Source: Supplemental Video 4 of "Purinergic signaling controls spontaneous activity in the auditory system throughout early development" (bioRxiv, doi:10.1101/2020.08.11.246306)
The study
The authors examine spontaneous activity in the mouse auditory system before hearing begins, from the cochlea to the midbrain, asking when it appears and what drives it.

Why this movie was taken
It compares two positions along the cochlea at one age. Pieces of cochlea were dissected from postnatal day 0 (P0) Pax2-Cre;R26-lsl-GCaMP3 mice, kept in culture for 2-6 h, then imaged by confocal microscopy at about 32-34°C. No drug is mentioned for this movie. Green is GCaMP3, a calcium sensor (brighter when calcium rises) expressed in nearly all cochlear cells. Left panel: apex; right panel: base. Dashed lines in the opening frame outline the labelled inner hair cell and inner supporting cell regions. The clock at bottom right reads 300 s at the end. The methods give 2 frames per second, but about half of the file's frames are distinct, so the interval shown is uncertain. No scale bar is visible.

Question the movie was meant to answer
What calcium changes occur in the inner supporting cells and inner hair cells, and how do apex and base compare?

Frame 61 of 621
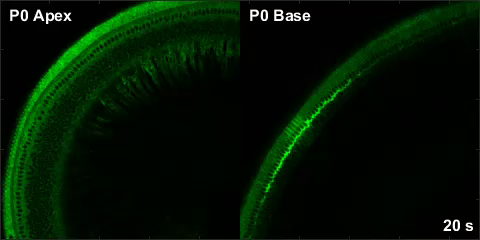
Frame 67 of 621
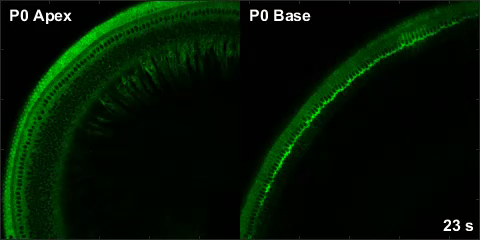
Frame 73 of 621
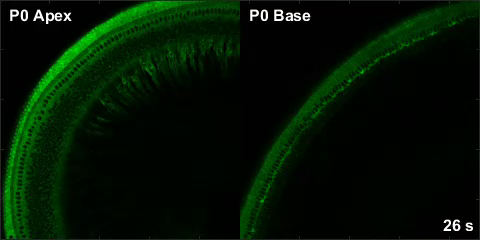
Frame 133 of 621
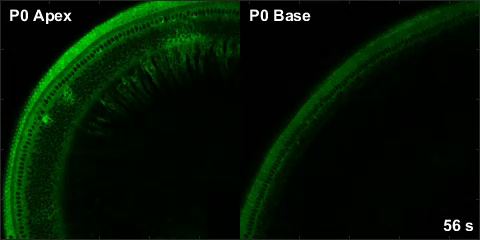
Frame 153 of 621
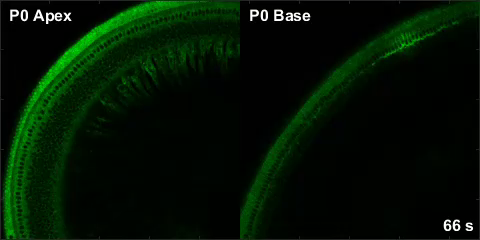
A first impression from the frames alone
Basal hair cells respond far beyond the supporting-cell cluster; apical signal stops at its edge. At 20-23 s and 265 s basal crescents run well past the striped foci. At 114 s (frame 249) and 211 s (frame 443) large apical clusters have no flanking line of active hair cells. Large apical supporting-cell responses therefore do not suffice for wide recruitment. Potassium spreading along the row, greater excitability of basal hair cells, or both could explain the difference; this is inference. It bears on the stated question, but the size of the mismatch, with clusters of comparable length, is informative about which step matures along the cochlea.

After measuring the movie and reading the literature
Basal hair cells respond beyond the supporting-cell cluster
In one newborn mouse base piece, 12 of 15 local supporting-cell calcium events came with hair cell calcium rises longer than the cluster, against 1 of 25 in one apex piece; the authors of the movie already report and plot this.

What cannot be tested comes first: the movie has one apex and one base piece, no depth stack, no cell marker and no drug. It can show a difference in reach, not its cause.

Before hearing begins, inner supporting cells fire local calcium events that excite nearby inner hair cells. The finding says this excitation runs far along the row at the base but stops at the cluster's edge at the apex.

The observation holds. After straightening both panels, the hair cell run was longer than the supporting-cell cluster in 12 of 15 basal events and 1 of 25 apical events; with the most generous cluster length, 11 of 15 and 0 of 25. Three basal events went against it, including a strong cluster at 185 s with only 14 px of hair cells. Some apical clusters do not reach the row, which exaggerates the contrast; matched for contact and length, hair cell runs were still 6 px at the apex (12 events) and 125 px at the base (9 events). Raw intensity gives the same ordering and isolated apical flashes are detectable.

Three cautions. The basal examples chosen, 20-23 s and 265 s, contain two foci or striped patches each. Large apical clusters do excite hair cells beside them; the flank is what is missing. And the basal row is active so often that some single pairings could be chance (up to 0.44 of shifted windows).

The basal line forms cups beneath hair cell nuclei while phalangeal-type stripes are more local, so hair cells are the likely source. In Video 3, a middle piece, 5 of 5 cleanly tracked control events also outrun the cluster; small late events do not.

The likely cause, inferred, is that more mature basal hair cells respond more strongly to potassium from the cluster, perhaps helped by phalangeal cells, which signal at the base but hardly at the apex. Potassium spread and excitability cannot be separated here, so which step matures is not shown. Dim basal supporting cells may hide part of some clusters.

The source paper says all this. Its text states that activation extends far beyond the active supporting cells, citing this movie, that supporting-cell events do not differ along the cochlea, and that phalangeal cells may contribute. Figure 6 plots count against count and response against distance in 6, 5 and 4 cochleae. The nearest other paper I opened found hair cell activity mostly similar at apex and base at P1-P7. Nothing is left as new; the finding is real, already published and of low interest as a lead.

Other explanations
1. Basal band is supporting cells, not IHCs: about 10% for the flanks. Against: cup-shaped under each IHC nucleus, about 3 px from it; single flashes at IHC positions persist with ISC activity blocked in the middle piece. For: GCaMP3 is in nearly all cells; no cell marker to test it.
2. Focal depth or tilt: partial contributor, about 20%. For: basal ISCs dim (F0 12 vs 29); crescents at 194 and 209 s have little visible ISC signal (0.40 and 0.27). There is no z-stack, so depth cannot be corrected. Against: taking the longest of lower-threshold ISC, near-row and stripe lengths still leaves 11 of 15 vs 0 of 25.
3. Apical clusters too far from the row: partly true (6 of 25 do not reach it at 0.5), but the gap remains among those that do.
4. Merging or chance overlap of basal events: true for 20-23 s; not excluded for some others (shifted-window fractions up to 0.44). It does not explain the absence of long runs in the apex (longest 35 px).
5. Display or baseline scaling: rejected by raw delta-F.

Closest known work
Nearest: the source preprint itself (text and figures opened): same movie, same claim, more cochleae; nothing is left as new. Its journal version, PMC7842760, could not be opened.
PMC6262317 (passages opened): Fura-2, P1-P7; IHC activity and synchrony mostly invariant between apex and base. Same cells; slightly older, and it finds little tonotopic difference.
PMC7015667 (passages opened): P2RY1, potassium redistribution, IHC excitability; P6-P8 apical recordings; no apex/base comparison in passages read.
PMC13237392 (review, passages opened): basal maturation occurs a few days earlier; supporting-cell waves synchronise IHCs.
PMC13402436 (part opened): fast stripe parallel to IHCs, assigned to supporting cells, mainly P4-P7 rat; similar shape, different cells and age.

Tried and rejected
Display and baseline scaling. Undetectable apical IHC signal. Gap closing in run lengths: without it the base is shorter in places (140 s 98 to 63, 259 s 119 to 60 px) but every one of the 12 stays longer than its ISC run. Cluster distance from the row as the sole cause. Merged foci as the sole cause. Speed of spread: 1 s sampling and neighbouring events prevent it. Relative 30%-of-peak lengths are noise-driven where there is no IHC response. The first timing script failed and was rerun.

